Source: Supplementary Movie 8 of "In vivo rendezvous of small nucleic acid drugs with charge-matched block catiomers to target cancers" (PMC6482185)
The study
The authors inject fluorescently labelled siRNA into the bloodstream of mice, either naked or with different carriers, and follow it in tumours of living animals. The tumour here is grown from BxPC3 cells, a human pancreatic adenocarcinoma line that forms nests of cancer cells surrounded by fibrous stroma. Pieces of tumour were placed in a dorsal skin fold chamber on BALB/c nude mice and left to vascularise.

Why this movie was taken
It is one of three matching films, each with a different form of the siRNA. Here Cy5-labelled siRNA was formulated with Invivofectamine, a commercial lipid nanoparticle reagent, and injected intravenously (24 µg siRNA per mouse). Intravital confocal imaging, 20x objective. Green: GFP made by the cancer cells. Red: Cy5-siRNA. Left panel merged, centre GFP, right Cy5. One snapshot every 30 min; the printed clock runs from 44 (apparently seconds) to 14:00:38 (h:min:s), 29 frames. Whether clock zero is the injection is not stated. Scale bar 100 µm.

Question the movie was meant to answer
Where is the Cy5-siRNA signal relative to the GFP-positive cancer cells, and does it change over time?

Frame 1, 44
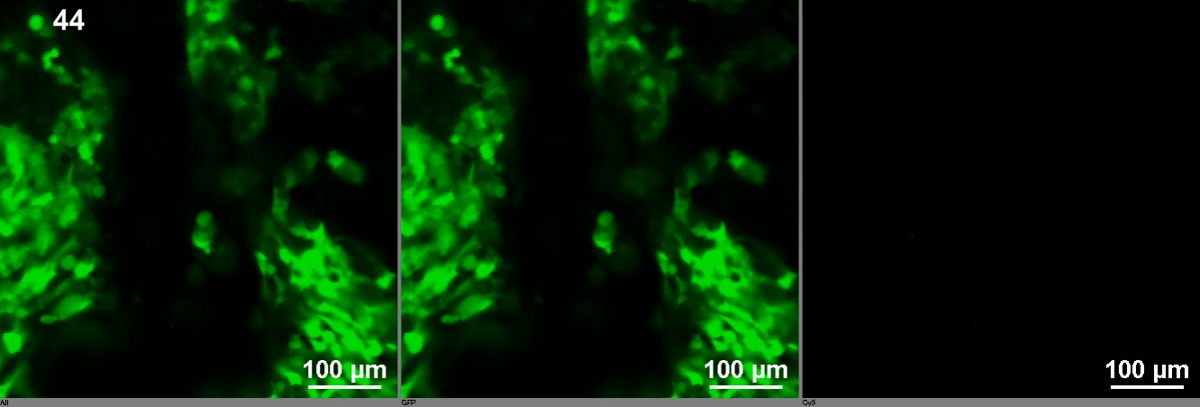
This is a living human pancreatic tumour graft fed by mouse blood vessels. BxPC3 cancer cells, marked by their own GFP, form two dense nests on either side of a wide GFP-negative tract, with a looser group above and a few isolated cells between. Many cells are elongated and lie side by side, while others are rounded. The tract is probably fibrous stroma carrying vessels, the usual layout in these tumours, but neither is labelled, so its contents are inferred.

Injected siRNA must travel in the blood, cross the vessel wall, pass through stromal matrix and then enter cancer cells, usually by endocytosis. Naked siRNA is typically cleared by the kidney within minutes. A lipid nanoparticle shields it, but its size slows passage through matrix, and liver and phagocytes take up many such particles. The film tests how far this formulation gets. Cy5 reports the dye's position, not whether the siRNA is intact or active.

At this moment essentially no Cy5 is detectable, either in the nests or as a vessel-shaped stream in the tract. The dose may not yet have been given or arrived, or its signal may be below detection; the undefined clock zero leaves this open. The frame therefore serves as a near-dark baseline for later Cy5 signal.

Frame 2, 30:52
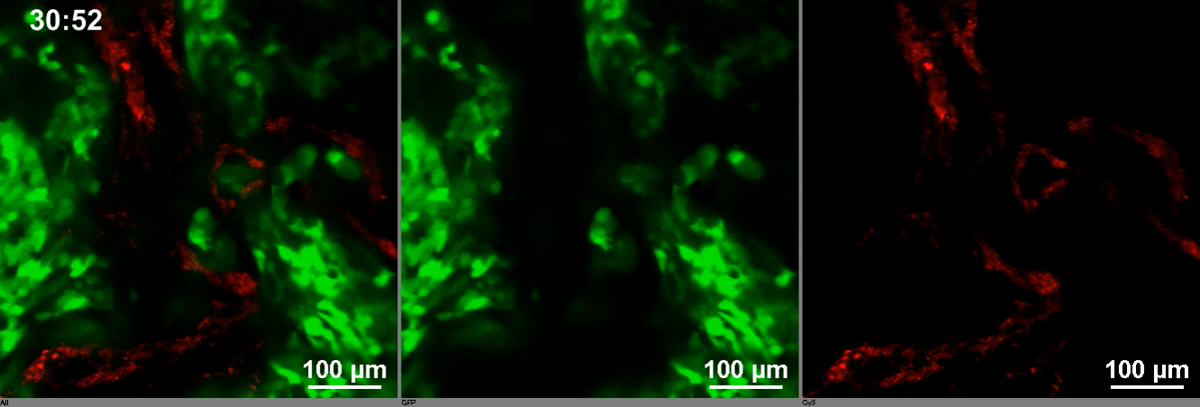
The lipid-formulated siRNA has now reached the tumour, and it lies in the tissue between the nests, probably along blood vessels, rather than in the cancer cells. Cy5 traces branching bands through the GFP-negative tract and beside the right-hand nest, plus a loop around a small, dim GFP-positive group. Over 90% of the signal lies where GFP is near background. The branching supports the earlier inference that the tract carries vessels, and makes clock 44 most likely a pre-arrival baseline.

The bands have ragged edges and bright spots, and in places they outline a darker centre. In the matching film of a polymer-carried siRNA, circulating Cy5 instead fills smooth, continuous tubes. Here particles in blood, particles or aggregates stuck to endothelium or taken up by phagocytes, and particles caught in stroma just outside the vessels could all contribute; without a vessel marker these cannot be separated.

Both nests remain essentially free of detectable Cy5, so vessel exit and matrix passage appear limiting so far. The nests' GFP pattern has changed noticeably since clock 44 and is about a tenth dimmer overall, most likely because tissue or focus shifted, so the two images do not show exactly the same plane.

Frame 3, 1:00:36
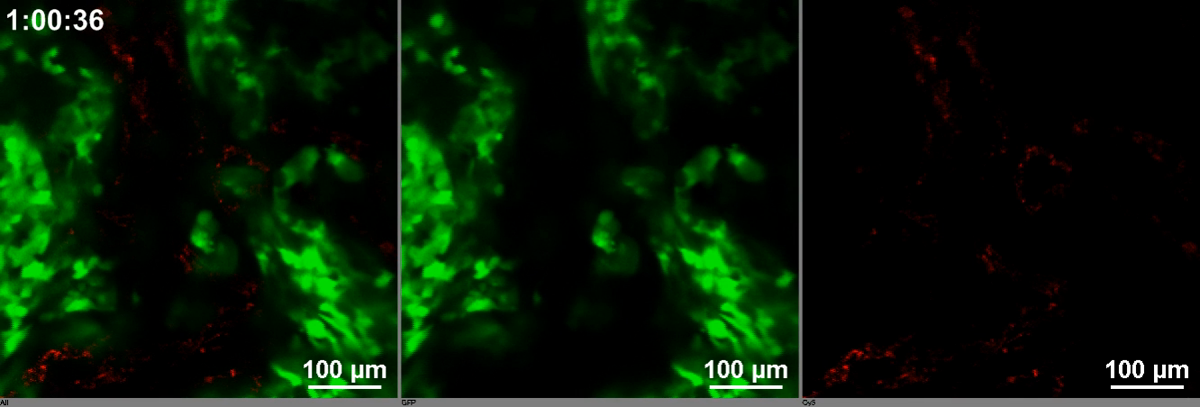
Most of the lipid-formulated siRNA signal has left the tumour's presumed vessels within half an hour, leaving a smaller fraction held in place. Total Cy5 falls by about 70%, and the broad bands thin to discrete puncta along the same routes: the upper tract, the loop around the small GFP-positive group, and the lower branch. The lower branch loses least, about 60% against 70 to 85% elsewhere, and keeps the brightest group. The cancer cells' GFP pattern still shifts modestly, so some change of focus is likely, but the same routes remain traceable and all lose signal, so focus alone is unlikely to explain the loss.

The diffuse part was probably particles or released dye in blood, since removed by liver, spleen or kidney; liver and spleen take most lipid-particle siRNA in other xenograft-bearing mice [PMC11925117]. The puncta are better candidates for wall-bound aggregates or particles inside endosomes of endothelial cells or perivascular macrophages, though the film cannot distinguish these.

The nests gained no clear Cy5 as the routes lost it, so bulk transfer into cancer cells is not seen. Uptake too dilute to detect, or dye quenching, remains possible. With less siRNA probably left in the blood, the drive for further delivery has probably fallen.

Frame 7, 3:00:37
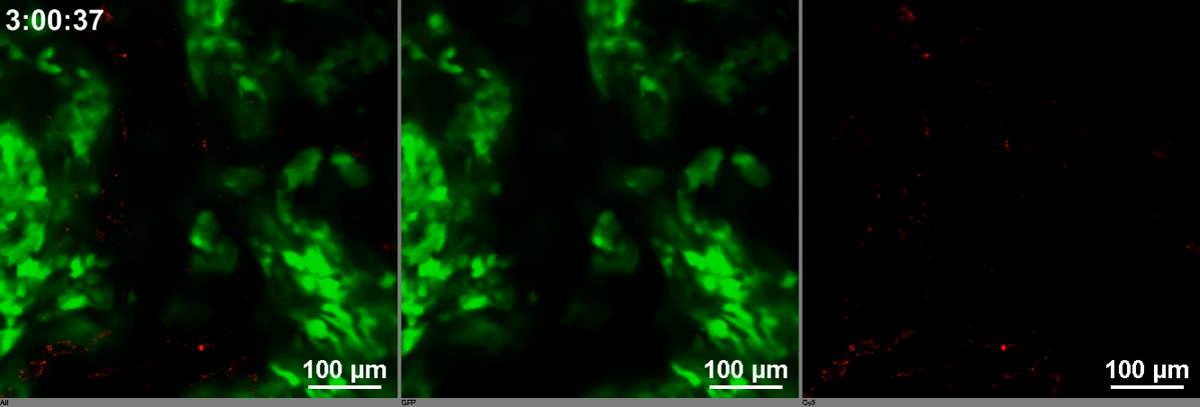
The tumour first holds its retained siRNA, then loses much of it in one half-hour. From 1:00 to 2:00 total Cy5 stays roughly level while some puncta become brighter and more compact; by 2:30 more than half the total has gone, and it changes little by 3:00. The loop around the dim GFP-positive group is then essentially gone and the upper tract is sparse, while the lower branch keeps most of the signal. One spot there, present since 1:00, stays in place and brightens through 2:30 as its surroundings fade, as expected of material collecting at a fixed site rather than particles in flowing blood.

Brighter compact spots could reflect clumping at the wall or pooling in endosomes of endothelial cells or macrophages. The sudden loss, with GFP almost unchanged across that half-hour, argues against focus drift; detachment, degradation with dye release, or carriage away by cells could explain it.

A few puncta also reach the left group of cancer cells. A bright one sits in its GFP-poor gap at 1:30 and 2:00 only, another holds at the nest border, and faint specks overlie dim GFP around 2:00 to 3:00. These could be limited escape from vessels, stromal or phagocytic cells, or small vessels. The bright nests show no lasting Cy5 gain.

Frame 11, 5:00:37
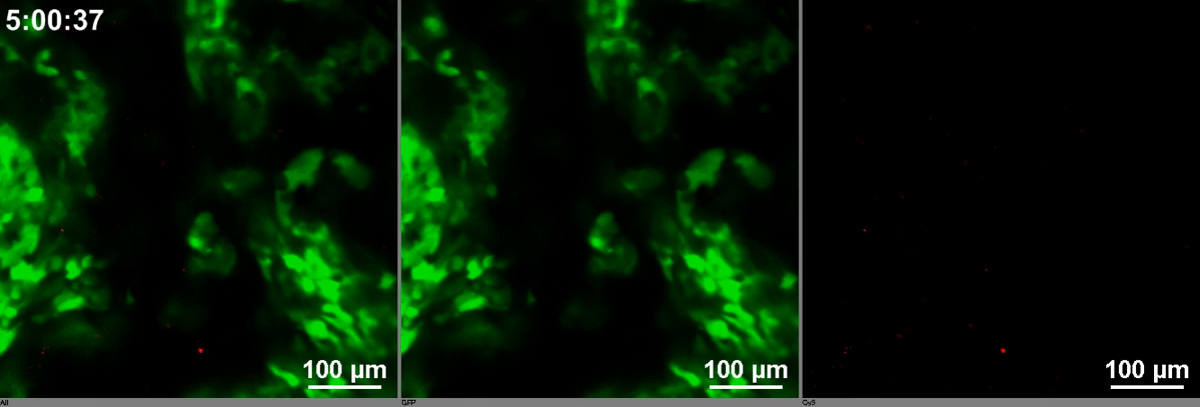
The tumour's presumed vessel routes have now lost nearly all of the retained siRNA signal, and no Cy5 gain appears in the cancer cells. Total signal halves again between 3:00 and 3:30, then dwindles along all routes. By 4:30 to 5:00 the lower branch, previously the richest, is reduced to a few faint specks and the one compact spot seen since 1 h.

That spot stays in place and bright, while a fainter one, also present since about 1 h, persists at the border of the left nest. Such uneven survival, with only slow change in the GFP pattern, argues against focus drift or uniform bleaching as the main cause, though a saturated spot could hide some dimming. The durable spots are probably large aggregates or heavily loaded endosomes or lysosomes in endothelial or phagocytic cells; smaller deposits have probably detached or been degraded, with the freed dye diluted or washed out.

Most of the faint border puncta noted at 3 h vanished, so they were not the start of a spreading front into the nest.

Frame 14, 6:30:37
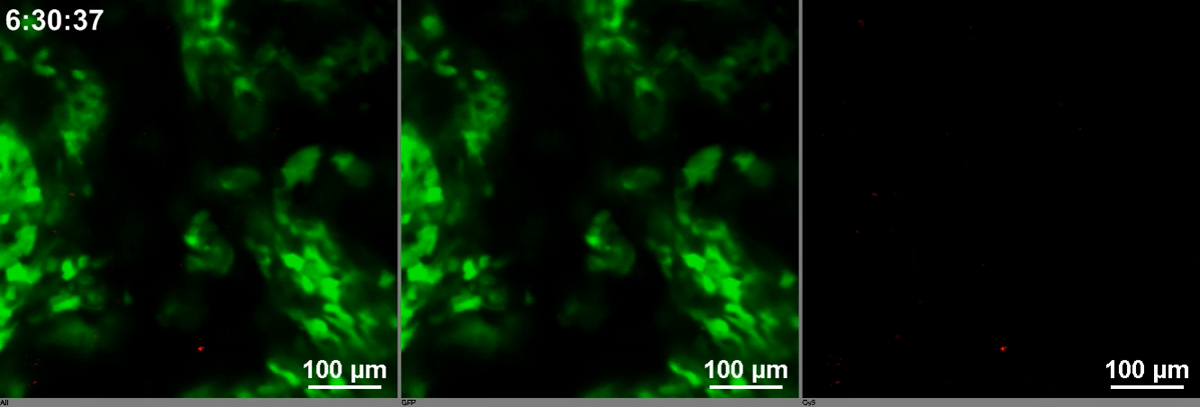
The tumour has settled into a low, slowly changing siRNA state: the presumed vessel routes are almost empty, and the cancer cells show no Cy5 gain. The compact spot on the lower branch keeps its place and much of its brightness, as expected of a large trapped aggregate or a loaded lysosome that breaks down slowly.

Elsewhere only sparse puncta remain. The one at the left nest's border brightens by 5:30 to 6:00, then fades, and it shifts about 10 µm in the same direction as the slowly drifting nest margin, as if held in tissue there. A second appears about 50 µm further along that border at 6:00 and dims by 6:30. Both overlie only dim GFP at the nest's edge, so they could sit in stromal or phagocytic cells, or on a small vessel. A fainter one in GFP-negative tissue near the upper end of the left group is present at every time point. The flicker probably reflects endosomes or carrier cells shifting through a thin optical plane; late capture of residual particles is less likely but possible.

The earlier disappearance of border puncta may therefore have been partly movement out of plane, not all loss.

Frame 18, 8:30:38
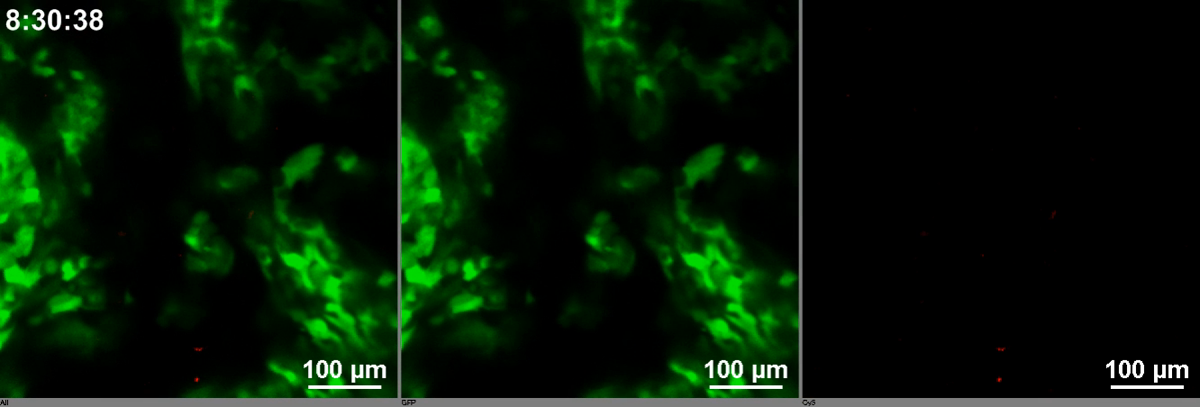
The tumour's siRNA burden stays near its floor, but what remains in the presumed vessel-bearing tract now looks partly mobile, and the cancer cells still show no clear Cy5 gain. A spot appears above the small GFP-positive groups at 7:30 and is gone from that place by 8:00, when fainter ones appear about 35 and 60 µm away. The further one, at the dim edge of the right nest, has a weaker counterpart about 15 µm away at 8:30. Meanwhile the left nest's border puncta fade out.

Motile phagocytes carrying swallowed particles could produce this, as could late-circulating aggregates that lodge briefly, or deposits drifting through the focal plane. Half-hour snapshots cannot link one spot to the next.

The long-lived spot on the lower branch has dimmed somewhat by 8:00, then looks flattened at 8:30, as a second spot appears about 40 µm away. Its peak drops by about a third from 8:00 to 8:30 but its total signal hardly changes, so the deposit has spread rather than shrunk, perhaps because its host cell changed shape. The second spot is about as bright in total, so it is unlikely to be a large fragment of the first.

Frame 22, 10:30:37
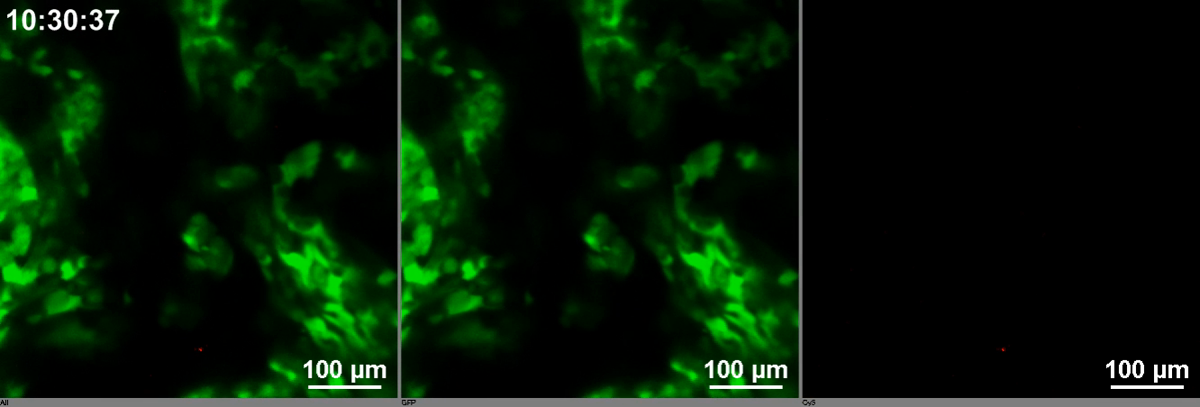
The lower vessel branch now retains a single durable siRNA deposit, while everything around it proves short-lived. The compact spot, flattened at 8:30, stays in place at every time point to 10:30, when it has a point-like core but is smaller than in earlier hours, its total signal down by about a quarter since 8:30. A single place kept throughout is against fragmentation; slow erosion, a slight tilt of its host cell through the optical plane, or bleaching fits better.

The second spot behaves differently. At 9:00 a weaker spot lies about 30 µm to one side of its earlier position, and by 9:30 nothing is visible at either place. If they are the same particle, it moved at a pace plausible for a phagocyte, but a separate aggregate lodging briefly is equally possible. A faint spot in the upper tract at 9:30 is also gone by 10:00.

The cancer cells keep their GFP and arrangement and gain no detectable Cy5. With so little visible siRNA left along the presumed vessels, substantial late delivery from this source looks unlikely.

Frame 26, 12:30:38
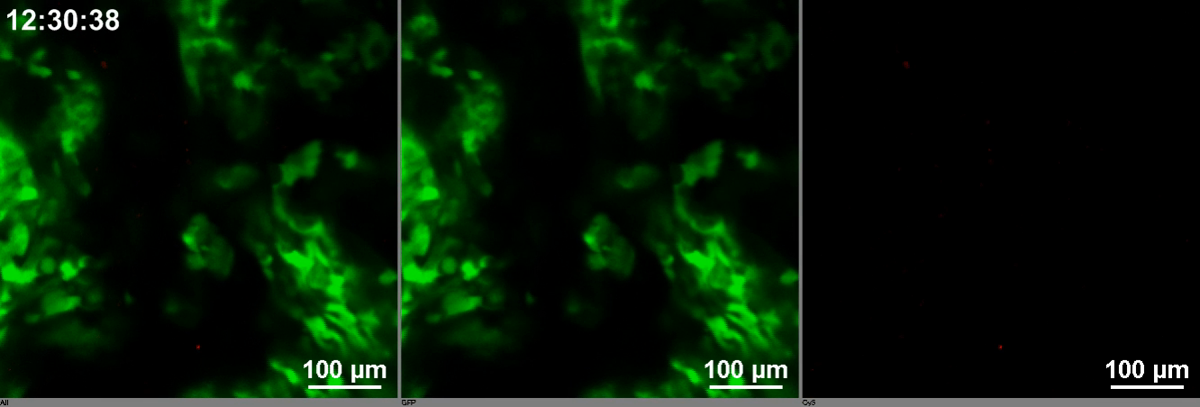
The tumour's visible siRNA stays near its floor, now one durable deposit plus a few transient ones, and the cancer cells still show no Cy5 gain. The compact spot on the lower branch persists at every time point. It dims sharply at 11:00 and 12:00 and partly recovers at 11:30 and 12:30, but never regains its 10:30 level. An eroding deposit would not regain signal, so the flicker probably reflects small focus shifts; the lower ceiling leaves room for slow erosion, bleaching or gradual drift out of plane underneath.

Elsewhere, a spot in the tract at 11:30 is gone by 12:00, when another appears over 100 µm away, beside the upper edge of the left nest. At 12:30 a spot lies about 14 µm from there, more than the tissue drifts in that time. If it is one object, that pace would suit a phagocyte carrying particles, but a separate lodged aggregate is possible.

It remains in GFP-negative tissue next to the cancer cells, so proximity is not evidence of delivery into them.

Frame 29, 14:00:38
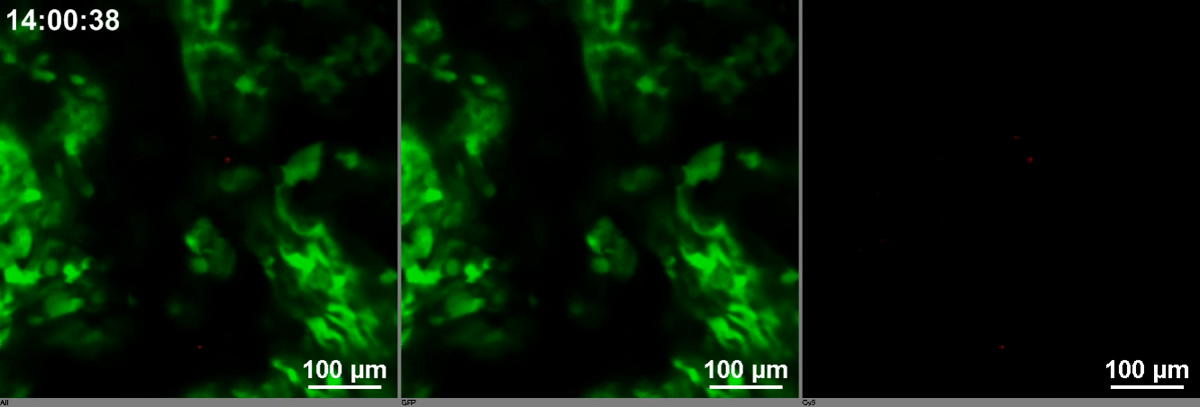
The tumour ends the film with almost no visible siRNA, and the last traces remain sparse and short-lived along the stroma and nest margins. The spot beside the left nest's upper edge shifts about 15 µm by 13:00, then vanishes. At 13:00 spots also appear in the upper tract and at the left nest's lower border; at 13:30 each lies about 10 µm from its first position, more than the tissue moves. By 14:00 neither is there, and two spots lie 35 to 60 µm further across the tract. Slow phagocytes carrying particles would fit the small steps, but deposits moving through focus or newly lodged aggregates remain possible.

The durable lower-branch deposit stays put but is dimmer at all three times than at 12:30, continuing its flickering decline; slow erosion, bleaching and focus drift remain possible together.

The cancer cells keep their GFP and gain no detectable Cy5. Over the film, this formulation reached the tumour's presumed vessels, was mostly lost within hours, and showed no clear build-up in the nests. Delivery below detection, or of siRNA separated from its dye, cannot be excluded.

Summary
This tumour graft has nests of GFP-positive BxPC3 cells separated by GFP-negative tissue that probably holds stroma and mouse vessels. Blood-borne siRNA must leave those vessels and cross matrix before cancer cells can take it up.

At clock 44, Cy5 was essentially undetectable. By 30:52 it traced branching, granular bands through the tract and around a small GFP-positive group, most likely along vessels. By 1:00:36 about 70% of the signal was gone, probably cleared from blood, leaving puncta on the same routes. These are probably wall-bound aggregates or particles inside endothelial or phagocytic cells. They held roughly level until 2:00, more than halved by 2:30, halved again between 3:00 and 3:30, and were nearly absent by 5:00.

One lower-branch deposit stayed in place from about 1 h to 14 h, brightening to about 3 h and later fading with flicker. A fainter one held at the left nest's border until 6:30. Most other late spots were transient. The nests never showed a lasting Cy5 gain. Their GFP pattern changed moderately, especially between 44 and 1:00:36, so the focal plane was not perfectly constant.

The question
The Cy5-siRNA lay mainly outside the GFP-positive cancer cells, along presumed vessel routes and later as isolated spots in the tract or at nest margins. A few puncta entered the left group's GFP-poor gap or overlay dim GFP, mostly at 1:30 to 3:00, but did not build up. The signal changed strongly: absent at 44, widespread at 30:52, punctate at 1:00:36, sparse by 5:00 and almost gone at 14:00:38.

The movie answers clearly for visible signal in this field: location and loss are plain, and no build-up in the nests is seen. The matching film of a polymer-carried siRNA (uPIC) shows such build-up can be seen: there Cy5 filled vessels for hours and later appeared as puncta over roughly a quarter of the bright nest area. This movie answers only partly for delivery. Vessels are unlabelled, border puncta cannot be assigned to a cell type, and dim uptake or siRNA separated from Cy5 would be missed. One field also cannot represent the whole tumour.

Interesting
First, siRNA loss came in stages: a diffuse part within half an hour, a pause of about an hour, then two sharp drops in the puncta. This could mean blood clearance followed by delayed detachment or degradation. I am fairly sure of the pattern, less of the cause; blood sampling alongside imaging with labelled lipid and siRNA would test it.

Second, retention was uneven. The lower branch kept the most signal at 3 h, and one deposit there brightened while its surroundings faded and lasted about 13 h. Slow flow, local endothelial binding or a loaded phagocyte could explain this. The persistence is clear, the host unknown; labelled vessels, flow measurement and macrophage or lysosome markers would help.

Third, several late spots appeared about 10 to 15 µm from an earlier spot half an hour before. Phagocytes carrying particles could do this, and in a mouse breast tumour motile macrophages are found in stroma while those on vessels are sessile [PMC5946803], but focal drift or newly lodged aggregates could too. My confidence is low; z-stacks every minute with labelled macrophages, and a repeat after macrophage depletion, would distinguish these.

